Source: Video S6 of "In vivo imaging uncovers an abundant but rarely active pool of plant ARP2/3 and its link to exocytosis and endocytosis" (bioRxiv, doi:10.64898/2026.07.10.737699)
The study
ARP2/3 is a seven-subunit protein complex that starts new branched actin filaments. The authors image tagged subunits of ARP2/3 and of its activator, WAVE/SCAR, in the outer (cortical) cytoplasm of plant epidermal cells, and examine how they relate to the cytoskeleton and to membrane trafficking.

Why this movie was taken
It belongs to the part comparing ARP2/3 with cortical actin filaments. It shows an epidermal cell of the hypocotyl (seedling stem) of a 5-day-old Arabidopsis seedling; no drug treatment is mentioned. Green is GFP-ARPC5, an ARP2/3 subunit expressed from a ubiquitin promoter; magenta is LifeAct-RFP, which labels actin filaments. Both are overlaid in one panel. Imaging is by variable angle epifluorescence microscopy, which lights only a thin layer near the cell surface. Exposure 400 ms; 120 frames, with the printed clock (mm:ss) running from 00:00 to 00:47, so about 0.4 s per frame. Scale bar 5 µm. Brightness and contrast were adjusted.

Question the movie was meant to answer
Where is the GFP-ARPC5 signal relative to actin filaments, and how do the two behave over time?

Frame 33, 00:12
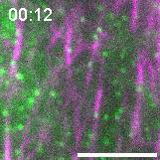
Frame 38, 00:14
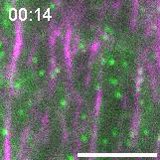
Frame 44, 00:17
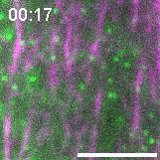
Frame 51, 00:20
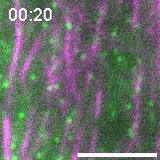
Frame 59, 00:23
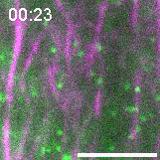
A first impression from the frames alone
An ARPC5 site on a strand's side stays occupied for about twelve seconds without a visible branch. Frames: from about 00:11 to 00:24 a spot is seen at essentially the same point (within about 0.1 µm for much of that time) while most other spots change within one or two frames; ARPC5 then reappears 0.3–0.4 µm lower. No LifeAct arm emerges there during the stay. Known: ARP2/3 stays at a branch base after nucleating, but a daughter filament would be expected. Inference: this may be inactive side-bound complex, an old branch point whose daughter was lost or bundled, or a fixed site beneath the strand that complexes revisit. Two residence classes (under a second and over ten seconds) would imply two kinds of binding.

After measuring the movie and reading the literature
An actin-nucleator spot stays put on a strand
In one movie of a plant epidermal cell, 2 of 567 tracked spots of a protein from the actin-branching machine ARP2/3 stayed almost still on the same actin strand for about 13 seconds, where a typical spot lasts about 1 second, and at the better-resolved one no side branch was seen.

ARP2/3 starts new actin filaments from the sides of old ones. Most GFP-ARPC5 spots in this movie last about a second. The first reader noticed one that stayed on an isolated actin strand, with no branch.

What limits the claim comes first. It rests on 2 of 567 tracks, both on one strand in one cell. I tested whether the spot sways with the strand; after removing trend and common sway the correlation is 0.27, p 0.20, so attachment to actin is not shown. The clear signal starts exactly as focus sharpens, so the onset is unseen. Step-bleaching and mutant tests cannot be run here.

The stay itself is real. A kymograph shows an unbroken line. Tracking with the paper's settings gives 13.6 s, frames 27-61, the sharp part 12 s, with 0.04 µm wander. Random shifting of frames never gave more than 6 hits in 30 frames at one point; here it is 30. Bright LifeAct casts no green ridge, so bleed-through is out. Signal reappears 0.32 µm lower for 5.6 s, as the reader said.

Details change. The spot is on the strand's axis, where a brighter LifeAct stretch ends. A second spot at the strand's foot stays 13.2 s over nearly the same frames. No arm grows at the upper site, while the same measurement shows a fork elsewhere as a separate lobe; a dim or bundled filament would be missed. At the lower spot LifeAct flares, so a branch there cannot be ruled out.

One exponential expects 0.006 such stays, so the reader's refutation test is not met. But the paper already holds this: Table S2 gives mean 1.09 s, SD 1.40 s and maximum 42 s for ARPC5, and Fig 1's legend mentions foci over 30 s. Immobile stays over 10 s also occur in 3 of 4 other movies, one each, but in 0 of 785 tracks of Video S7, the same reporter. A heavy tail does not prove two kinds of binding. Foci on LifeAct seemed to last longer, but displaced masks gave nearly the same effect, and the authors find LatB reduces short dwells.

Best reading: a rare long stay at a fixed cortical point on or under the strand. The holder, whether actin, an old branch base, a membrane site or a microtubule, is untested. In vitro, branch-forming complexes stay while most encounters end within a second (PMC3762362), and Abp1 prolongs branchless side binding to seconds (PMC6057921). What is left as new is a location for two members of a reported tail: modest interest.

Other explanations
1. Stable complex at an old or bundled branch base (about 20%). For: in vitro, productive ARP2/3 stays with the branch while non-productive binding mostly ends in <1 s (PMC3762362); the spot is at a step in LifeAct brightness and the lower spot at a flare. Against: no arm at the upper site. LifeAct here cannot separate filaments within a bundle.
2. Fixed membrane site (exocyst, endocytic or ER-PM contact) or microtubule under the strand, holding or repeatedly drawing ARP2/3 (about 40%). For: no demonstrated sway with the strand; immobile stays in S1-S3 without an actin label; exocyst/TPLATE/microtubule colocalization in the paper. Against: no marker here; no ER association found by the authors; 0 of 785 immobile long stays in S7.
3. Serial visits by short-lived complexes. Random visits excluded (30/30 vs at most 6/30); guided revisits are not. Amplitude varies (about 50-164) and rises with time (r 0.59), so one bleaching fluorophore is unlikely, though focus and encoding also change it.
4. Focus sets the apparent start, and perhaps the lower spot's end: likely for those edges; it does not create the spot.
5. Bleed-through: rejected.
6. Drift, frozen frames or compression: unlikely; mean frame-to-frame change never falls below 15.4.
7. Immobile autofluorescent or peroxisome-linked body: about 5%; size is that of ordinary foci (FWHM about 0.3 µm) and it disappears.
Rivals 1 and 2 are sub-cases of a long stay at a fixed site.

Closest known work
Nearest: the source preprint (opened): same construct and movie, stays to 42 s, mostly inactive foci. Left as new: only the location of these two stays on one actin strand and the absence of a visible branch at one of them.
PMC3762362 (opened): yeast Arp2/3 in vitro; most nascent-branch encounters end in <1 s without a daughter, branch-forming complexes stay until bleaching. Same: short and long residence. Differs: there the long class has a visible daughter; here none is visible, in a plant cell.
PMC6057921 (opened): yeast Arp2/3 on filament sides lasts 0.37 s on average; Abp1 makes 13-20% of bindings last about 2-6 s without a branch (monomer-free assay). Same: prolonged branchless side binding. Differs: in vitro, shorter, other species.
PMC3762189 (opened): cortactin, not ARP2/3, stays tens of seconds at branch junctions and filament sides.
PMC3709099 (search listing only): ARP2/3 localization in Arabidopsis pavement cells; not read.
Xu et al. 2024 (ARP2/3 and cortical branching in Arabidopsis) is cited by the preprint; not found in search, not read.

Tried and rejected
Bleed-through (no green ridge under bright LifeAct). Random revisits (shift null). Frozen or duplicate frames. Clean two-class dwell distribution (log-likelihood gain 5.6, inconsistent between movies). 'Foci stay longer on actin' (displaced masks give nearly the same difference). Attachment to the strand by shared sway (partial r 0.27, p 0.20). Shared loss of many tracks at frames 61-66: 7 of 10 live tracks ended, not unusual against other windows. The first all-movie track list was contaminated by printed labels and clock; repeated without them. Step bleaching not usable in compressed, contrast-adjusted 8-bit video.

